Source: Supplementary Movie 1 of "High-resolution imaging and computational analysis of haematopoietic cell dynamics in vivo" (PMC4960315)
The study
The authors use confocal microscopy to film blood-forming cells inside the skull bone marrow of living, anaesthetised mice, and develop software to track single cells and measure their position relative to parts of their surroundings.

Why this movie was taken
It is a basic demonstration of the imaging method. The recipient is a transgenic mouse expressing dsRed from a ubiquitous promoter, so the marrow microenvironment is red and acts as a backlight. It received haematopoietic progenitors lacking lineage markers (Lin-) from an actin-GFP donor, so transplanted cells are green. Recipients of Lin- cells were imaged 1 to 12 h after transfer. No separate vessel or bone marker is mentioned for this movie. Single panel; clock (hours:minutes:seconds) at upper right, frames about 10.3 s apart, running from 00:00:10 to 01:48:57 of a recording lasting 06:01:23. Scale bar 100 µm. The caption mentions an arrow on a green cell.

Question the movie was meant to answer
Can single transplanted cells be seen within living marrow over time, and how do they behave relative to their surroundings?

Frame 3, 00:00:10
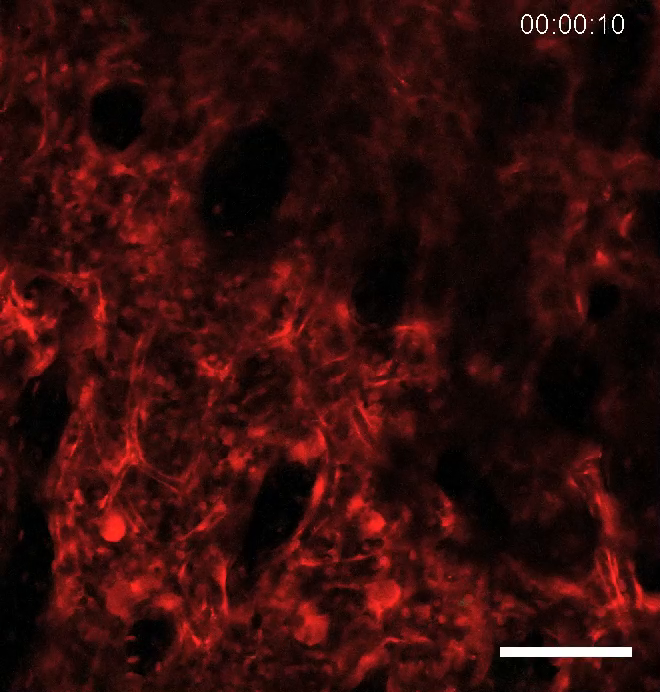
The recipient's own skull marrow fills this view, a soft tissue inside bone where stromal, endothelial and blood-forming cells are packed together. All of them can express dsRed from the ubiquitous promoter, so brightness reflects expression level, cell thickness and imaging depth, and cell identity must be read from shape. Thin, branching strands, some with paired edges, probably belong to small vessels or stromal processes, and elongated cells curve along the flank of one dark oval space. Several bright, rounded cells about 20 µm across are large for marrow and could be megakaryocytes or macrophages. The smooth-edged unlabelled spaces, tens of micrometres wide, are probably bone: in a companion movie of the same study, similar spaces carry a rim of bone-mineral label, whereas vessels there do not. No bone or vessel label proves it here. The dimmer region probably lies deeper or under more bone.

In other work, transplanted progenitors reach marrow through the blood, adhere to endothelium and lodge in the tissue, where signals such as CXCL12 help retain them [PMC4827072]. The experiment asks whether single Lin- donor cells, marked by actin-GFP, can be followed there, and whether they migrate, pause or divide. Two very faint GFP signals are already present, one beyond the small round space and one in the lower marrow. They may be donor cells out of focus, but one frame cannot separate that from autofluorescence.

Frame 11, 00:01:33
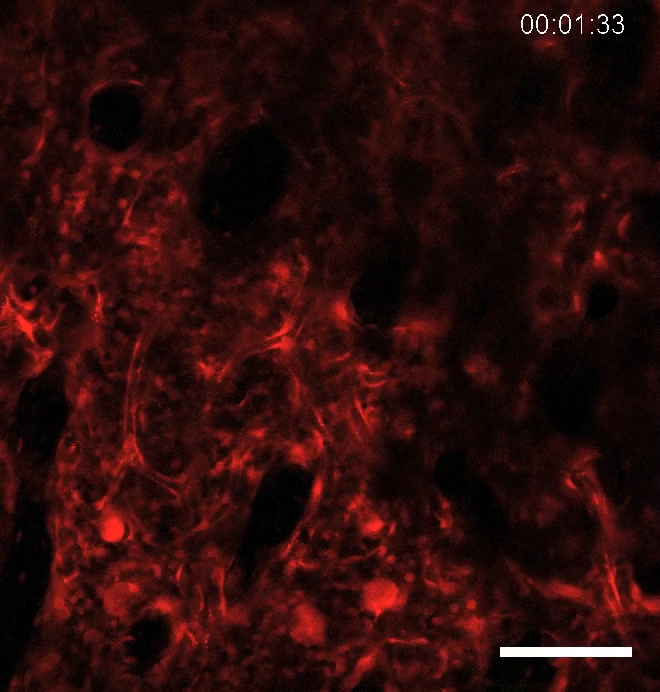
The host marrow keeps its architecture over these 83 seconds. The large rounded cells, the forked strand and the unlabelled spaces all hold their places relative to one another, as expected for resident cells anchored in tissue. One population does not stay still: small round dsRed-expressing cells in narrow strips of the lower marrow take up different positions within tens of seconds, which suggests blood cells passing or pausing in vessels. Elsewhere, fine strands come into view while others fade gradually and together, which fits a slightly different depth being imaged better than many cells remodelling at once.

That shift adds some anatomy. The forked strand's paired edges can now be followed further along its length, which favours a small tube, probably a capillary or arteriole, over a single stromal process. A thin lining also shows more clearly around part of one round space; flattened cells lining bone are the likelier reading, though endothelium cannot be excluded by shape. The two faint GFP signals remain at nearly the same places, too weak to call donor cells, so homing and migration remain untested here.

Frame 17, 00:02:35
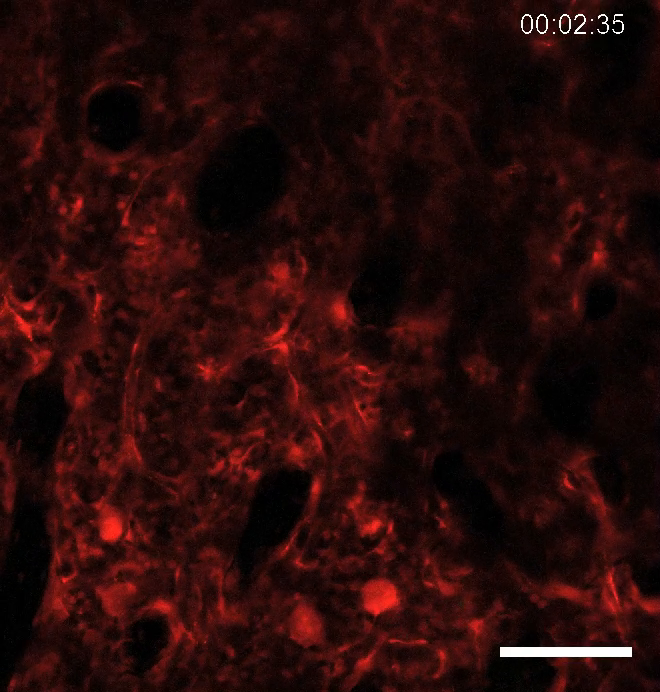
The host marrow framework again stays in place over these 62 seconds, with no resident cell clearly migrating or dividing, while small round cells in the lower marrow continue to change position. The forked strand's lower branches dim while its stem stays paired-edged, and other fine strands fade or sharpen elsewhere in the same minute. The optical plane is therefore probably still drifting slowly through fixed tissue, and the branches have not necessarily retracted. Both faint GFP signals sink almost to background in the same minute, as expected if the plane is moving away from them too.

The new depth shows the linings better. A thin rim now follows more of the round space's edge, so this space has a cellular or matrix border, most simply cells lining bone, though endothelium remains possible. Beside the large oval space, a small unlabelled gap now separates the elongated flanking cells from the neighbouring marrow, perhaps a small vessel or a pocket between cells. One large rounded cell shows a smoother, fuller outline, more likely a section nearer its middle than swelling within a minute.

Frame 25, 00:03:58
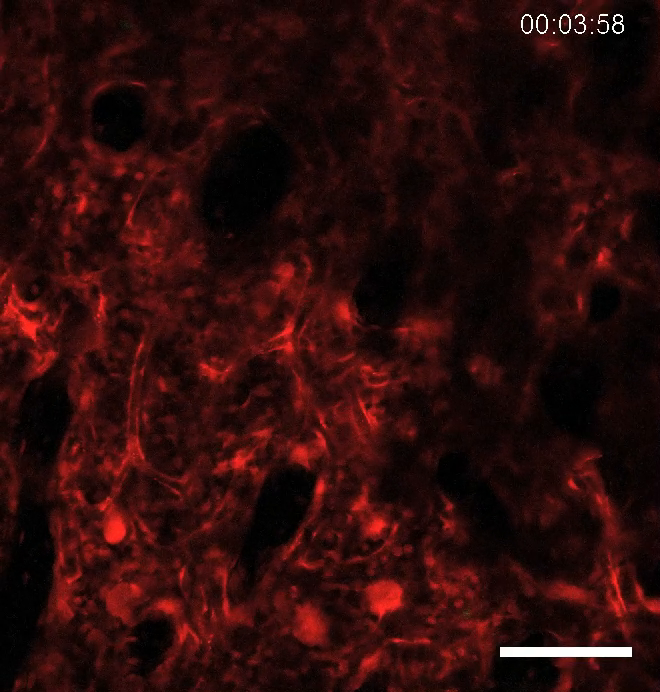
The host marrow is still holding its architecture, and the forked strand now looks like a stable, branching small vessel. Its lower branches sharpen again over these 83 seconds, along the same paths as the faint traces at 00:02:35, so they had only dimmed. New sprouts would not grow tens of micrometres this fast, so returning focus explains the change better. Paired edges run down the stem and into one branch, as expected if thin endothelial walls enclose a lumen, though no flow is visible to confirm this.

The other branch now appears to reach the bright rounded cell, which tapers toward it. Its size and place fit a megakaryocyte, which in other work measures about 20 µm and usually sits against vessels [PMC5527048]. A macrophage is less likely, because F4/80-labelled macrophages in a companion movie are branched and not rounded; a single plane cannot prove contact. The gap beside the large oval space is no longer distinct, so it is probably shallow. The two faint GFP signals are back, the lower one clearer, as focus returns. Their return to nearly the same places favours real objects over noise, but not yet donor cells over autofluorescence.

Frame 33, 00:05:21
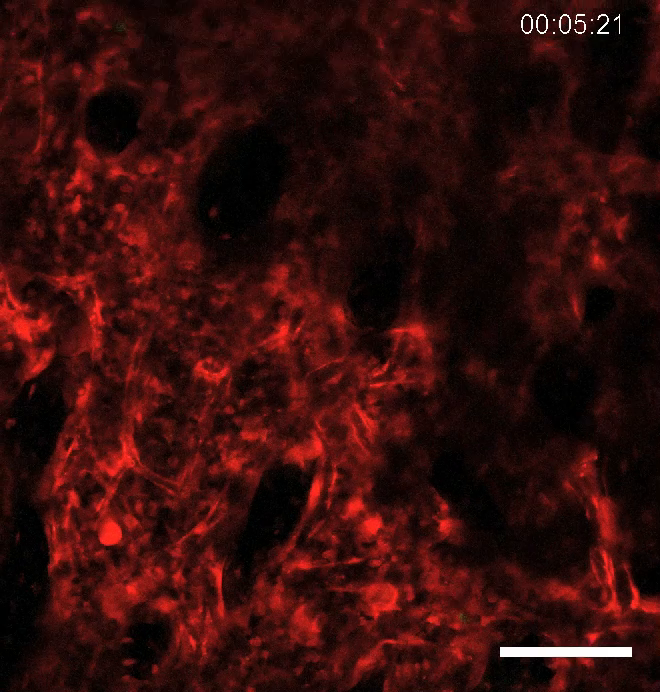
The resident marrow still looks anchored. The framework changes little until about 00:04:39, then over the next 42 seconds the whole tissue shifts a few micrometres together and a different layer comes into view, so this is probably tissue displacement and not many cells remodelling at once. The forked vessel's stem fades while its junction and one branch persist.

The bright rounded cell loses its taper and looks nearly circular, and the branch now stops short of it, so contact is not established. Beside the elongated cells flanking the lower oval space, a roughly parallel strand appears, perhaps the far wall of a small vessel. Small dsRed-expressing bodies now lie inside the upper oval space and the long space at the tissue edge; if these spaces are bone, they are probably osteocytes, with wall cells cut obliquely the main alternative.

Two faint GFP signals move with the tissue, the lower one now the clearer. They are probably donor cells partly out of focus, though autofluorescence is still possible.

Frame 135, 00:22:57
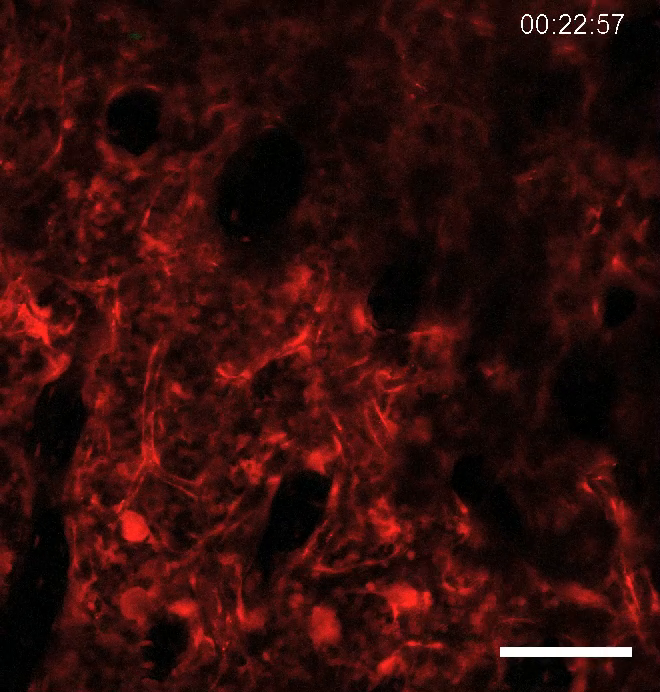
The resident marrow keeps the same cells and vessel layout over nearly 18 minutes, while the tissue as a whole moves about 15 µm sideways and is seen at slightly different depths. The forked vessel is still there, its paired walls now traceable along the stem and into both branches, so it is neither sprouting nor regressing on this timescale. The large rounded cell has stayed beside it, which supports a resident cell, probably a megakaryocyte; contact remains unproven. The bodies inside the long unlabelled space also keep their places, as osteocytes in bone would and cells in a lumen would not. In narrow strips of the lower marrow, by contrast, round dsRed-expressing cells regroup within 21 seconds, clearly by 00:09:29, so these strips are probably sinusoids carrying blood cells.

Both GFP-marked objects now move relative to the tissue, which makes donor cells much more likely than autofluorescence. The upper one holds still until about 00:16, then shifts roughly 7 µm while it becomes elongated, about 9 by 5 µm, ending some 6 µm nearer the round space. The lower one moves about 17 µm, mostly between 00:11 and 00:17, away from the edge of the round-cell strip, before fading by 00:22:57. It is probably the same cell throughout, although it is lost from view for a few minutes.

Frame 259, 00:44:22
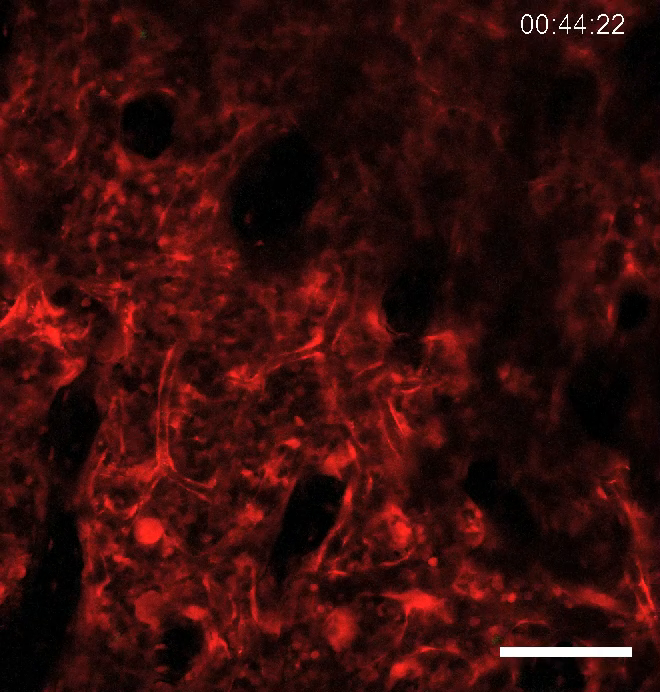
The resident marrow keeps the same framework over another 21 minutes: the forked vessel, the lined spaces and the large rounded cells hold their relative positions while the whole tissue moves about 11 µm sideways. The vessel's paired walls fade and return along the same paths about every 5 minutes. Such a regular change in imaged depth, too slow for breathing or heartbeat, explains this better than regression and regrowth. The large rounded cell beside the vessel looks almost circular again and the branch stops just short of it, but its centre has not moved relative to the fork. That supports a resident cell seen in another section and leaves contact unproven. Small rounded dsRed-expressing cells in the lower marrow keep changing position within 21 seconds, inside the same narrow strips as before, so they are probably blood cells in a fixed sinusoid and not merely a new depth.

The upper GFP-marked cell is now about 5 µm farther from the round space and shifted to one side, roughly 6 µm in all. The lower GFP-marked cell dims and returns with the focus cycle and has come back by about 10 µm or more along the margin of the sinusoid. Both are probably donor cells moving slowly and locally; neither enters, leaves or visibly divides.

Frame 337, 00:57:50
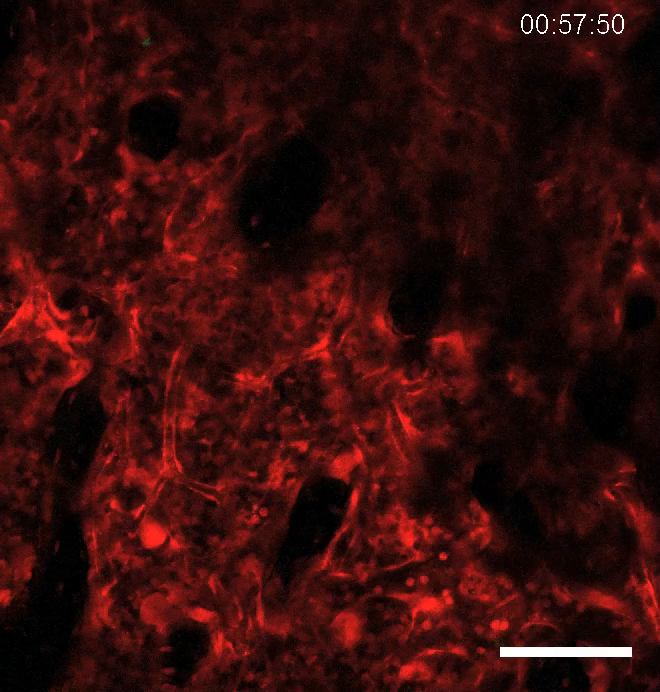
The marrow framework stays anchored while a population of small host cells within it keeps rearranging. The forked vessel, lined spaces and large rounded cells keep their layout, and the tissue has shifted together by only about 5 µm. In the lower marrow, smooth round dsRed-expressing cells about 6–7 µm across appear in different numbers and groupings within tens of seconds, while neighbouring strands stay recognisable. Depth changes alone therefore explain them less well than cells moving through a wide, slow-flowing sinusoid, though no single cell can be traced and no direction is clear. Their round outlines suggest they slow or pause, since fast-flowing cells would probably smear.

Between the fork and the lower oval space, a few similar cells now cluster in a dark pocket, perhaps another sinusoid. The upper GFP-marked cell is clearer and sits at the end of a curved host strand, perhaps a stromal or endothelial process. It has moved about 6 µm back toward the round space, so it is more likely a slowly moving donor cell than fixed autofluorescence; one plane cannot prove that it touches the strand. The lower GFP-marked cell first moves back by several micrometres, then mostly holds its place at the margin of the sinusoid, fading in and out with focus; it is faint now.

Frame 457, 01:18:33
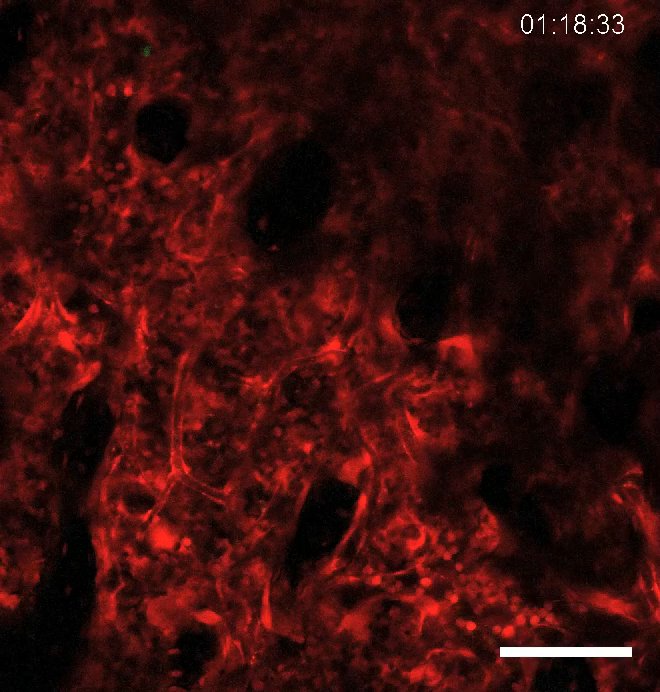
The upper GFP-marked cell can now be treated as a donor cell: the movie's own arrow marks it from 01:02:40 to 01:16:50. The cell has stayed in the same neighbourhood for 20 minutes, so it has been retained locally and has not travelled far through the marrow. After subtracting a tissue shift of about 6 µm, it sits roughly 7 µm from its earlier place, about one cell diameter and slightly nearer the round space. The displacement builds up steadily through several cycles of fading and returning focus, so slow crawling explains it better than one changed optical section. No division is visible. The lower GFP-marked cell reappears at about 01:08 and again at 01:14:45 and 01:19, beside the burned-in scale bar that partly hides it, and shifts back and forth by roughly 10 µm.

The forked vessel and lined spaces persist. Small round host cells keep regrouping in the lower marrow, where some line up along a dark channel bordered by a strand, strengthening the sinusoid interpretation. Similar cells are now clear near the upper round space, probably in another vessel. The pocket near the fork no longer shows its cluster distinctly.

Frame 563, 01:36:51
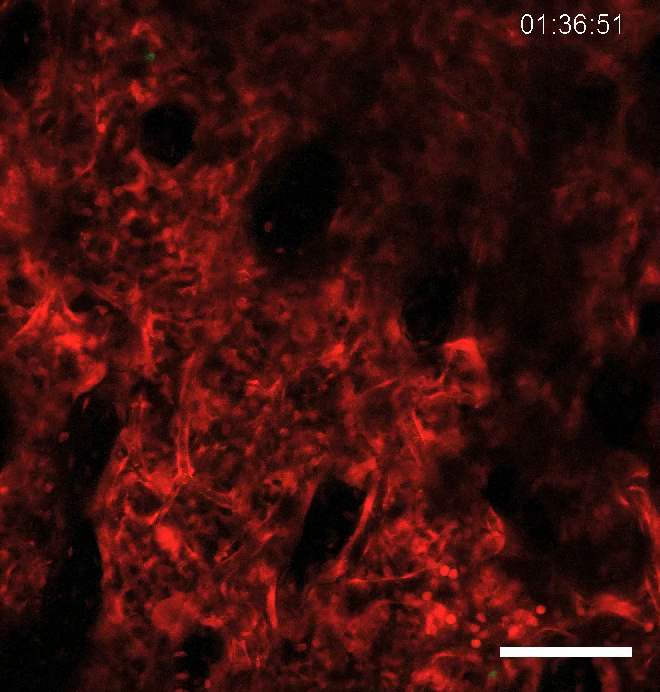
A second donor cell migrates through the lower marrow while the first stays in place. The lower GFP-marked cell is faint beside the scale bar at 01:26:09, brightens and moves about 10 µm to an angled bright host cell at the edge of the sinusoid by 01:28:55, then turns back. It passes behind the burned-in scale bar, shows at its far edge at 01:32:22 and emerges fully at about 01:34:06. By 01:36:51 it lies roughly 34 µm from its turning point, near an unlabelled space, a mean of about 4 µm per minute. Its reappearance is therefore mainly a cell coming out from behind the bar and into focus, not a new arrival from blood. Moving away from the strip where blood cells pass suggests crawling in the tissue, though without a vessel marker this is a guess.

After subtracting a tissue shift of about 5 µm, the upper GFP-marked cell sits within about 3 µm of its place 18 minutes ago, so it is nearly paused.

Small round host cells keep regrouping next to the thin strand below the lower oval space; two now sit at its end. The strand itself persists while its neighbours change within about 40 seconds, so it is probably a sinusoid wall with cells passing or pausing along it. The forked vessel remains; the large cell beside it only looks dimmer and more irregular, probably another section. No division is visible.

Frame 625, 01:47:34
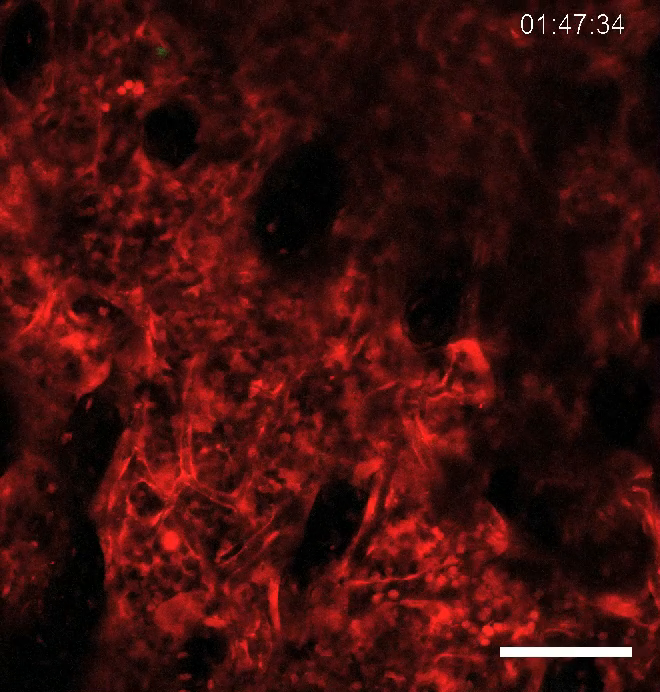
Both donor cells move, at different speeds. The lower GFP-marked cell continues away from the sinusoid at about 3–4 µm per minute until 01:40:39, then slows to about 1–2 µm per minute and nears the edge of the imaged field by 01:45:50. Over these nine minutes it covers roughly 20 µm; by 01:47:34 it is barely detectable there, so it may be leaving the field or the focal plane. After subtracting a tissue movement of about 3 µm, the upper GFP-marked cell lies about 8 µm from its earlier place, mostly sideways and only about 3 µm farther from the round space. Most of that shift falls between about 01:39 and 01:44, so this cell also seems to alternate pausing with short crawling steps. No division of either cell is visible.

Host cells move on a much faster timescale. The cluster of small round cells at the strand's tip at 01:46:52 is still there 42 seconds later but with its members rearranged, while others occupy a dark channel now bordered by strands on both sides. This strengthens the sinusoid reading and suggests that cells linger at the tip. A bright cluster likewise regroups near the upper round space, about 35 µm from the upper donor cell, probably in another vessel. The strand's curved end comes and goes with imaged depth, and the forked vessel persists.

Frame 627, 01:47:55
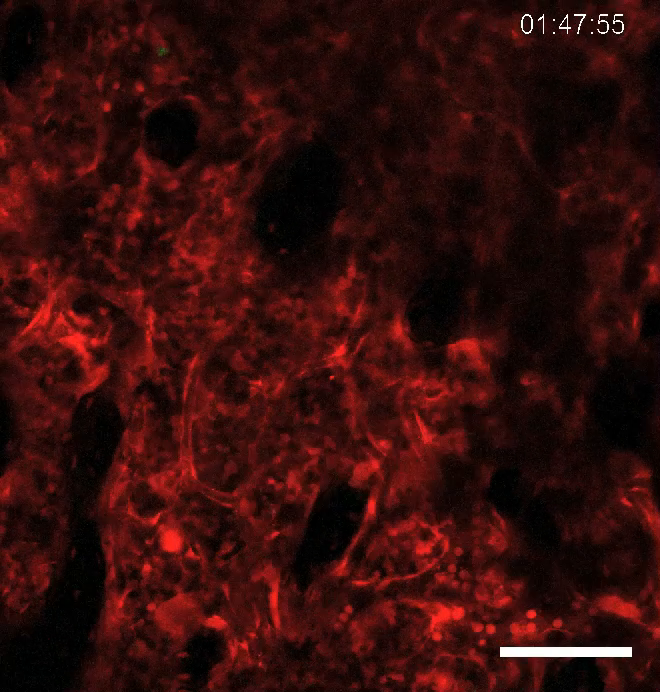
Small host cells regroup again within 21 seconds, while the upper donor cell stays put. The two round cells just below the thin strand are gone from that spot. Three now sit in a short file near the strand's outer end, and others form a loose row in the lowest marrow, as expected for blood cells passing or pausing in a sinusoid. The bright cluster near the upper round space has also largely gone, leaving only a few separate cells.

The imaged depth changes too: the paired-edged strand beside the lower oval space fades and the thin strand's curved end returns, so not every lost cell must have moved. With that curve visible, most round cells lie outside it and a denser patch of marrow lies inside, so the strand is probably a sinusoid wall bending around a marrow island.

The upper GFP-marked cell shows no resolvable displacement, so its slow shift does not visibly continue here; 21 seconds is too short to rule out crawling. The lower donor cell is only a trace at the edge of the field, so its movement can no longer be judged.

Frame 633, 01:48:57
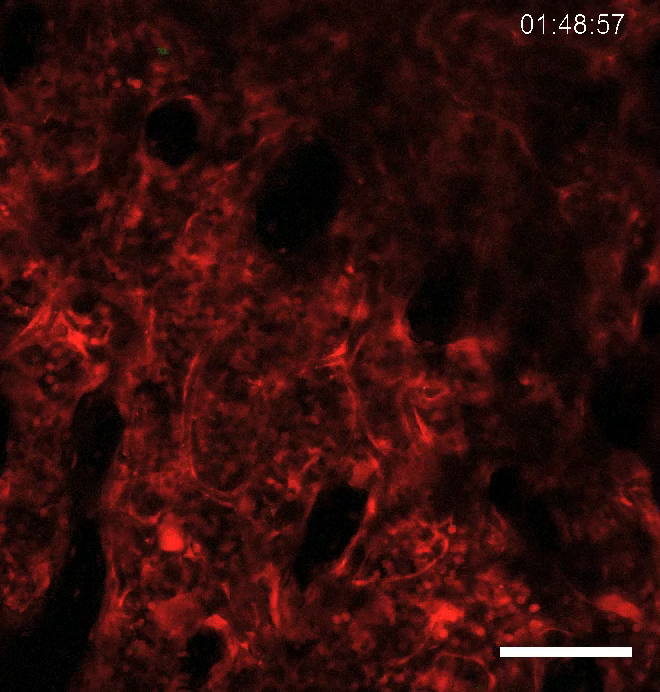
Small host cells keep redistributing through the probable sinusoid in the lower marrow. The loose row in the lowest marrow has tightened into a small group by 01:48:15, then thins to a few scattered cells by 01:48:57. Over the same minute, one round cell appears just outside the upper end of the curved strand. That strand stays sharp throughout, so at least beside it cell movement explains the change better than a new imaging depth. No common direction emerges, and cells this alike cannot be matched between frames, so passage, pausing and brief adhesion remain possible. Two cells still lie where the short file of three was, which hints that some linger.

Elsewhere, the dark pocket beside the branching bright strands changes shape and shows rounded bodies, probably a slightly different section.

The upper GFP-marked donor cell keeps its place relative to the round space. Its signal is fainter and flatter, more likely a different section than a shape change; it neither travels nor visibly divides.

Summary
The host marrow acts as a stable scaffold through which two donor cells move slowly, while small host cells redistribute within seconds to minutes. From 00:00:10 to 01:48:57, the lined spaces, forked small vessel and large rounded cells keep their arrangement as the whole tissue drifts about 43 µm. The tissue brightens and dims about every 5 minutes, and the vessel's walls fade and return along the same paths, so repeated focus changes explain this better than remodelling.

From the first minutes to the end, round dsRed-expressing cells 6–7 µm across regroup inside the same branching strips of lower marrow, beside a sharp, curved strand, and next to the round space. These strips change about twice as much between frames as the marrow around the forked vessel. They are probably blood cells passing or pausing in sinusoids.

Relative to the tissue, the upper GFP-marked cell strays at most about 24 µm and ends about 17 µm from its place at 00:09:29. The lower one, if the same cell throughout, ends about 59 µm from its start by 01:45:50. Neither visibly divides. In other work, adhesion and CXCL12 help retain such cells [PMC4827072]; neither is tested here.

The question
Yes, for single cells. Two GFP-marked cells are faintly present from the first frame and can be followed in living marrow through the focus cycles. The upper one carries the movie's arrow from 01:02:40 to 01:16:50 and is still present at 01:48:57. It remains local, about 40–50 µm from the edge of the round space, crawling in short steps between pauses and sitting for part of the time at the end of a host strand. The lower one stays within about 25 µm of its start for most of the movie, close to a probable sinusoid, then travels away from it at about 3–5 µm per minute from about 01:29 to 01:41, passing behind the burned-in scale bar, and slows near the edge of the field.

Two cells cannot show how the donor population behaves. No entry from blood, proven contact with a vessel or division is seen, and without vessel or bone markers their niche is unknown. Only the first 109 minutes of about six hours were examined.

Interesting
First, the two donor cells differ: one mostly pauses, the other pauses and then runs. In other work, progenitors also alternate runs and turns and differ widely from cell to cell [PMC9469981]. I am confident that both move, because a third weak GFP-range signal near the tissue edge, perhaps autofluorescence, stays fixed within about 4 µm. I am less sure that the lower signal is one cell throughout, since it is sometimes lost or hidden. Z-stacks and a vessel label would show whether it crawls inside or outside the sinusoid.

Second, small host cells cluster, file and disperse beside the curved strand while it stays sharp (01:47:55–01:48:57), in channels that keep their place for the whole movie. This suggests a slow-flowing sinusoid with brief pausing or adhesion. I am confident about movement, less about adhesion. Injected dextran, a CD45 or Ter119 label and faster imaging would separate flow, adhesion and focus changes.

Third, the smooth unlabelled spaces are probably bone. Small bodies inside the long one keep their places throughout, like osteocytes, and similar spaces in a companion movie carry a bone-mineral rim. The large rounded cell beside the forked vessel also keeps its place. Its size and stillness fit a megakaryocyte, which in other work is about 20 µm and sessile [PMC5527048], better than a macrophage, which the companion F4/80 movie shows as branched. Osteosense, CD41 and endothelial labels in three dimensions would decide.

